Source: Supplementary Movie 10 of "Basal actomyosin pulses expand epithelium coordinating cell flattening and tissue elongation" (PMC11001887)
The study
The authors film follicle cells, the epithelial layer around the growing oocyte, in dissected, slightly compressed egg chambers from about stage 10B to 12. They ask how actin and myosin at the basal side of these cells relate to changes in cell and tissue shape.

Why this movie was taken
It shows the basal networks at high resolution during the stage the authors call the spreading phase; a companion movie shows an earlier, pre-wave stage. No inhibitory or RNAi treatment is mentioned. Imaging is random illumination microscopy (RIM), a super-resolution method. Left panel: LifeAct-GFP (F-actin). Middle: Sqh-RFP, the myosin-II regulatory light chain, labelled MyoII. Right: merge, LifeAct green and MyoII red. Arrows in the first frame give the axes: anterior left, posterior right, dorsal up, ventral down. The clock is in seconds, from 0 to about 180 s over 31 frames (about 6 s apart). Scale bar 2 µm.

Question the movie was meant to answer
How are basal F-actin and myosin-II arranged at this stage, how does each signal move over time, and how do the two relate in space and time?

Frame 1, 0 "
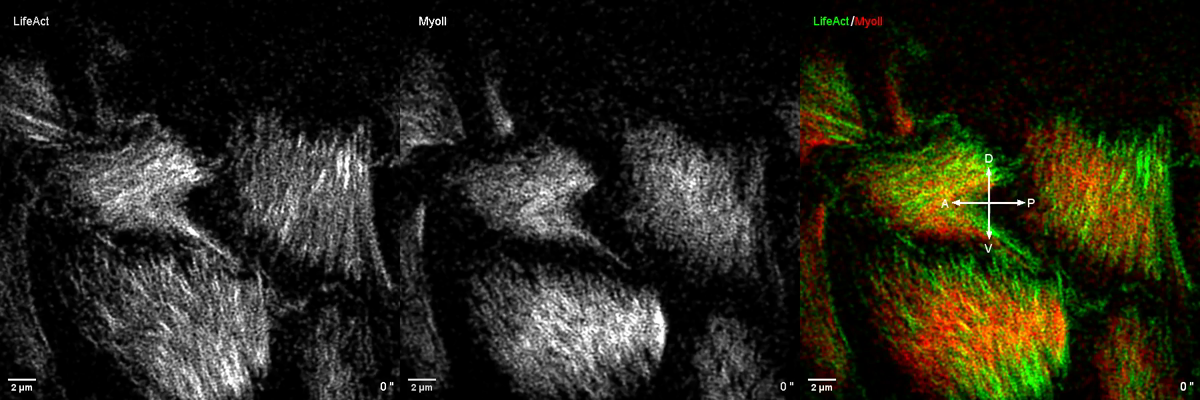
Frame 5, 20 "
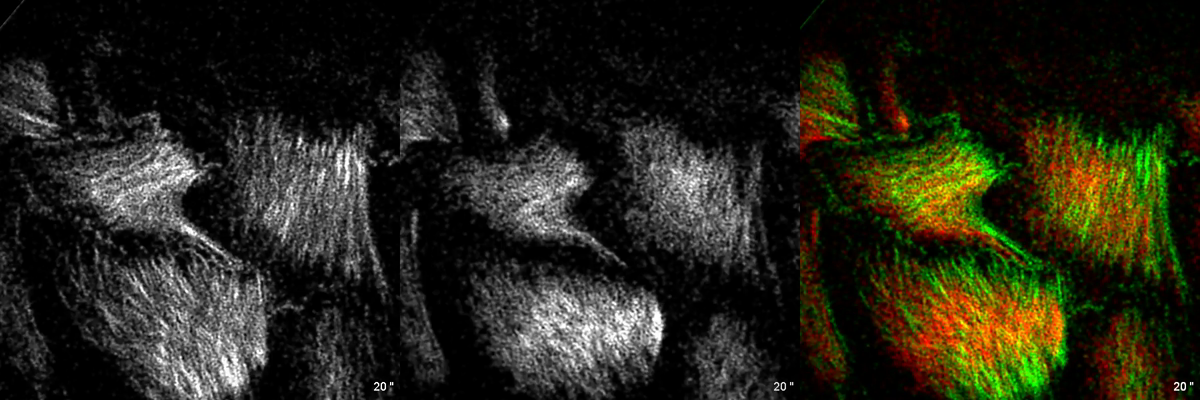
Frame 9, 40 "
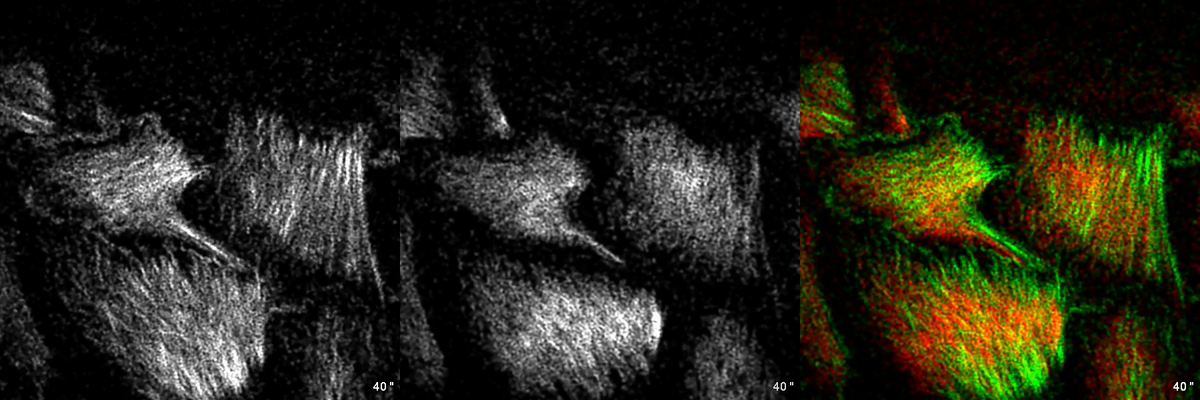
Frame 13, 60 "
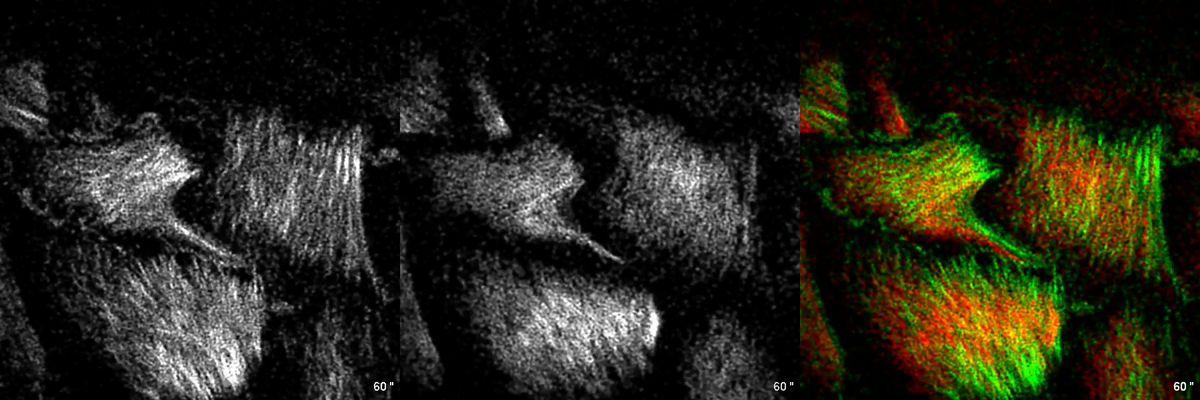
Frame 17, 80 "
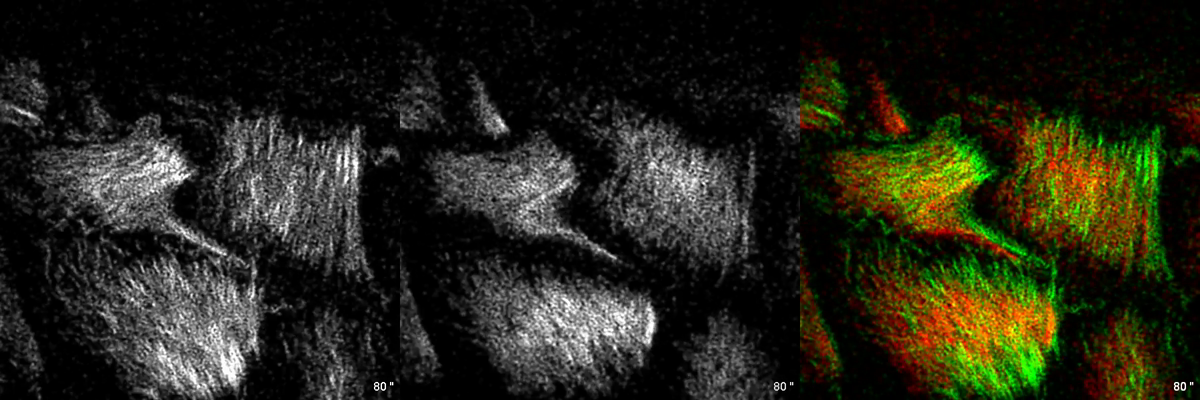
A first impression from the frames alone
The cable gains myosin but gets longer, not shorter. Seen in frames: Sqh along the cable becomes continuous and brighter over the first 40 s while LifeAct there stays nearly level. The tip stays fixed and the concave edge recedes by about 2 µm over the movie. Inference: the cable behaves like a retraction tether held at an adhesion, with motors loading under stretch or holding tension, rather than like a shortening contractile bundle. Myosin gain leading to elongation is the opposite of the simple expectation.

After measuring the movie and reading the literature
One trailing strand gains myosin while drawn out
In one of three strand-like structures in a single movie, the rear strand of a sliding fly egg-chamber cell gained about half again as much myosin in 45 seconds, with level actin, and its base receded by about 2 micrometres; whether the stretch causes the gain was not tested.

What could not be tested comes first. Calling this strand a loaded tether needs an adhesion label, a membrane marker, a laser cut and many strands. None exists here, and the repeat test went against generality: one of three strand-like structures in this movie shows myosin gain with lengthening.

Within that limit the observation is real. During late oogenesis follicle cells slide anteriorly over the matrix. One cell leaves a strand at its posterior-ventral corner. Sqh along it rises 50% in 45 seconds and becomes more continuous, with LifeAct level; continuity is lost again by the end. The concave edge at its base recedes 1.9 µm in both channels, while the tip slips only about 0.5 µm. Signal summed across the strand rises too, so narrowing is not the cause.

A new test sharpens this. Following the cell body, Sqh stays within 4% of its start while the strand gains 50-68%. A whole-cell pulse is therefore a poor explanation; my earlier fixed-box reading was misled by cell movement.

Cause is another matter. Most of the recession occurs after most of the Sqh gain, at the same or higher rate, so the two overlap without a visible link. The cell pattern moves anteriorly and the neighbour fills the gap, which fits a corner being passively drawn out. Stretch-driven recruitment, a local pulse and a focal change all remain possible for the Sqh gain.

Evidence against: a tail on the right-hand cell loses Sqh (39 to 18) and LifeAct (92 to 67) over frames 1-17; a dorsal spike gains Sqh (box mean 19.7 to 27.4) without lengthening. In Movie 12 the ventral talin patch itself moves anteriorly, and the paper finds little recoil in spreading networks. No comparable strand was seen in five other movies, none a fair test.

The source paper shows the strand in Supplementary Fig. 9a but analyses its right-hand neighbour. At cell scale it already reports myosin rising with, and usually after, area. The nearest mechanism is motor enrichment on passively stretched Dictyostelium strands. What remains new is one local example, of modest interest.

Caution: Sqh and LifeAct are offset by about 0.6 µm here but hardly in Movie 9. Registration should be checked before reading the red and green sides of the strand, or the paper's spatial separation, as biology.

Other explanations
1) Myosin gain drives elongation (5%). Against: about 80% of the recession comes after most of the Sqh gain, at an equal or higher rate. Caveat: nothing is known before time zero, so order alone does not settle cause.
2) Whole-cell basal pulse. Against: body-following Sqh is flat, which overturns my earlier fixed-box reading of 53 to 80, contaminated by the cell sliding through the box.
3) Local pulse or Sqh flow into the cable, unrelated to stretch (45%). For: spike gains Sqh without lengthening; base patch loses 10% late; Sqh features seem to slide toward the base, but that direction is against inflow from the cell body (unvalidated).
4) Focal change (20%). For: single section on a curved tissue, channels not aligned. Against: LifeAct level.
5) Narrowing concentrates Sqh. Against: cross-section sum rises; width 5-6 px throughout.
6) Stage drift makes the tip look fixed. Against: displacements differ (right-cell posterior edge 16 px, lower-cell posterior edge 22-24, notch 27, Sqh tip about 8). A common component is not excluded.

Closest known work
PMC11001887 (opened): nearest by system; same movie, the cable visible but unanalysed; myosin rises with expansion at cell scale. Left as new: the local gain in one trailing strand while body Sqh is flat.
PMC3192770 (opened, passages): nearest by mechanism. A GFP-myosin II motor-domain probe enriches on passively stretched strands in Dictyostelium more than actin, and on aspirated cortex at 15 s against about 105 s for actin. Differs: organism, mutant S1 probe, known stretch. Left as new: a possible example with Sqh in a living epithelium, stretch unproven.
PMC4812326 (opened, passages): peripheral stress fibres extend up to twofold under pull and recover; no myosin gain in passages read.
PMC6353629 (abstract only): stretch induces Drosophila actomyosin cables.
PMC11518831 (abstract only): stretch activates Rho in C. elegans spermatheca.

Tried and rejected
Whole-cell pulse: rejected by body-following Sqh. Drift by cross-correlation locked onto texture: lower cell -4.5 px LifeAct, -21.6 px Sqh, so edges were used. Edge thresholds failed for the mid-cell anterior edge before frame 16 and the right-cell posterior Sqh edge; not used. LifeAct tip not measurable: tracker reached the window edge. Kymograph speeds (Sqh about 0.4 px/frame near tip, LifeAct 0.1-0.2) not validated. Right-cell tail used only for frames 1-17, since later Sqh readings jump to other structures; its length was not measured.

